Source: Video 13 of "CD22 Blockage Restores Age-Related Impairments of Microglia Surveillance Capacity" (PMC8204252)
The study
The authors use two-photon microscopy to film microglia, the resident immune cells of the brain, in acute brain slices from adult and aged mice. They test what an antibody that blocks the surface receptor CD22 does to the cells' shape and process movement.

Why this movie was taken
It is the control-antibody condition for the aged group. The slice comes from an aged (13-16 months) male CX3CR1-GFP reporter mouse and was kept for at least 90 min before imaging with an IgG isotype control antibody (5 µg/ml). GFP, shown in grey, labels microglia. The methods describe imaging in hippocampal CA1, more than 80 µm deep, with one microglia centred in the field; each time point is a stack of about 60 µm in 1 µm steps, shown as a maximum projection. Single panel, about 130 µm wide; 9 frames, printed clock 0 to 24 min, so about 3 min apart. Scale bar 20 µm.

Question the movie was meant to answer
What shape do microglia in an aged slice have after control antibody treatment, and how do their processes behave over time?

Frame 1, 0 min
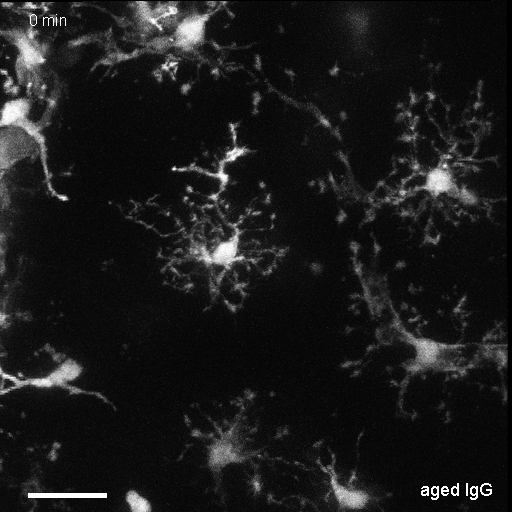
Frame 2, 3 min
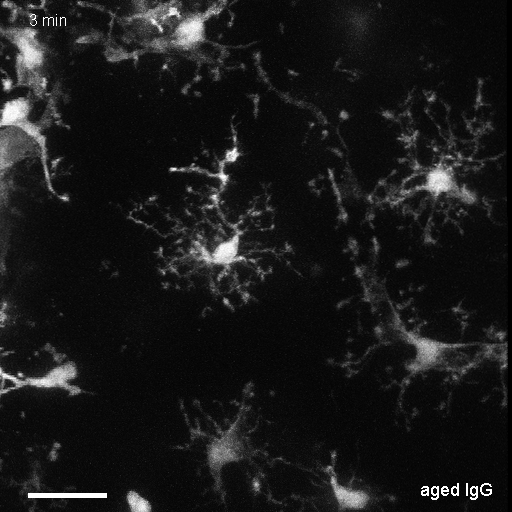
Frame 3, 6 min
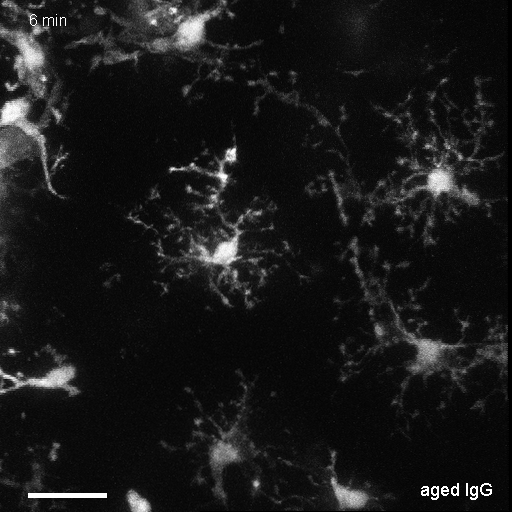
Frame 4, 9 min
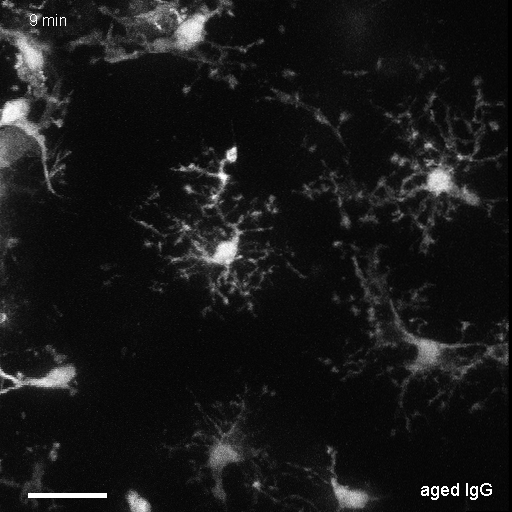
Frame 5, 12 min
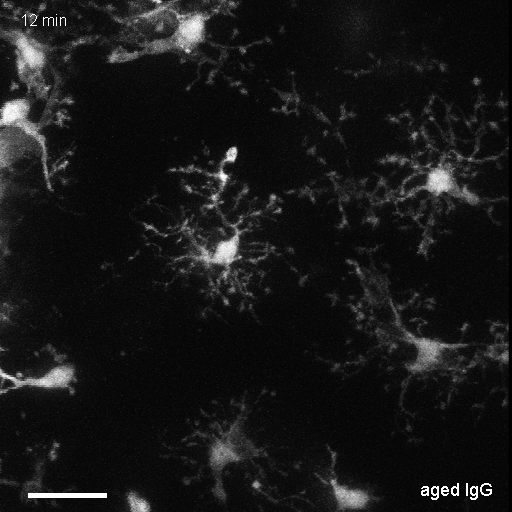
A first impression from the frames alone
The central cell steadily withdraws one flank while its opposite flank explores. Seen: the outermost reach of this flank moves toward the soma in almost every frame. By eye the total is about 10 µm in 24 min, or about 0.4 µm/min, well below the 1-2 µm/min of single tips. The side arm on the same flank also ends up shorter, while between 9 and 18 min the opposite flank fills the gap toward the upper-right cell. The notes called the gains and losses scattered, but each loss on this flank adds to a one-way trend. Inference: fast twig turnover may sit on a slower re-polarisation of the arbor, moving membrane and cytoskeleton from one side to the other or away from a local cue. The upper-left cell extends new twigs toward the vacated space, so neighbour avoidance is possible, but the distance between them is large.

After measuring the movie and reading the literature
One microglial branch shortens amid ordinary turnover
In this aged brain slice one long branch of the central microglia really shortens for 24 minutes, but 7 of 13 other cells measured in the same study's movies lost at least as much reach on one side in a consistent way, so there is no good evidence that the cell is shifting its whole shape.

Three tests that the re-polarisation claim needs cannot be run: branch tracing in unprojected stacks, filming for hours, and any marker of a cue. A fourth, comparison with randomised turnover, was run but mostly failed its positive control. The claim is therefore unsupported rather than disproved.

What is seen is one branch. The long tortuous process on the upper-left flank shortens by about 13 µm in 24 minutes. As the outer part empties, the remaining stretch grows thicker and brighter, and the summed signal is held to about 15 minutes. That favours true shortening over sinking out of the imaged depth. The final loss is less clear, because signal then falls faster than the general dimming. Radial reach on that side drops from about 25 to 19 µm, with or without bleaching correction.

The wider description fails in parts. The side arm keeps its length for 12 minutes, then drops in one step, partly by fading in place. Left-flank area at 150-180 degrees does not decline steadily. A second process 25-30 degrees away seems to extend, but it is partly detached and only suggestive. The truly opposite side loses area. The gain lies to the north-east, among processes of the upper-right cell.

I measured 13 other hand-picked cells in six movies. Seven of 13 have a one-sided reach loss at least as large (5.9 µm) and consistent (rho -0.8 or lower), and six of 13 have a larger polar area shift. Against my reading, more sectors fall consistently here than in 12 of 13 cells, the worst sector is more orderly than in all but one, and the polar path is straighter than in 11 of 13. No cell of 14 shows significant polarity drift, but that test found a synthetic withdrawal in only one of three trials.

Depth remains a worry. This movie dims most of the six, loses bright structures, and gains a diffuse soma; the paper describes only x,y registration.

The source paper counts retractions and extensions in bulk. Continual extension and retraction in all directions is established in hippocampal slices, including over 19 minutes, and has been measured in CA1 across ages. Nothing is left as new beyond one branch's trace. Ordinary surveillance is the best explanation, at about 0.8; why this branch retracts is untested.

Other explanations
1. Slow re-polarisation of the arbor: about 0.07. For: ordered left reach loss; polar shift points north-east (44 deg); straighter polar path than 11 of 13 cells; area gain at 30-60 deg. Against: left area at 150-180 deg does not fall steadily, the true opposite side loses, the shift is mid-range, and the gain is partly in a zone shared with a neighbour. Sign-flip p=0.34 (8 frames) and 0.15 (9 frames), but the test found a synthetic withdrawal at p<0.05 in 1 of 3 trials and the reach test in 0 of 3.
2. Depth drift or bleaching as main cause of the long-branch loss: about 0.08; as a contributor to side-arm, top-shaft or last-frame losses, perhaps 0.4. For: strongest dimming, bright losses, a diffuse soma entering, side arm fading in place, signal lost after 18 min; only x,y registration described. Against: signal accumulates in the shortened branch to 15 min; reach falls at scaled thresholds too. Cannot be closed without stacks.
3. Avoidance of the upper-left vessel-associated cell: about 0.03. The gap stays wide and no contact is seen. Untestable here: no marker of a cue.

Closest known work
Nearest, opened in passages: PMC5783715 (THIK-1). Hippocampal-slice microglia show continual extension and retraction in all directions, with a 19-min overlay. Same: simultaneous gains and losses at baseline over a similar span. Different: not the aged IgG condition; no single-branch trend in the passages read. PMC10929239 (APOE4 and ageing, opened in passages): extension and retraction over 20 min in CA1 and entorhinal slices at 6-21 months; APOE genotypes. PMC8204252 (source, opened in passages): same experiment, bulk indices. PMC13365027 (opened in passages): soma mobility in aged cortical slices; here the soma moves under 1 µm. PMC12157663 and PMC10746140: listings only, not opened. Eight searches of openly licensed titles and abstracts surfaced no arbor-sector re-polarisation paper, which is not proof of absence. Left as new: nothing established, only the measured trace of one branch.

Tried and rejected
In-plane drift as cause: rejected, residual shift <=0.1 px. Bleaching alone as cause of the reach loss: disfavoured, it persists with bleach-scaled thresholds at three levels. Depth exit for the long branch: disfavoured to 15 min only. Sign-flip null: discounted after its positive control mostly failed. First diffuse-soma box misplaced, corrected. North-east gap filling as proof of this cell exploring: rejected. Same-flank extension as firm counter-evidence: downgraded, since its tip jumps and is partly detached. Corrected from my first draft: two of the branch sums, and the angle between the two left-flank processes (25-30 deg, not 40-50).

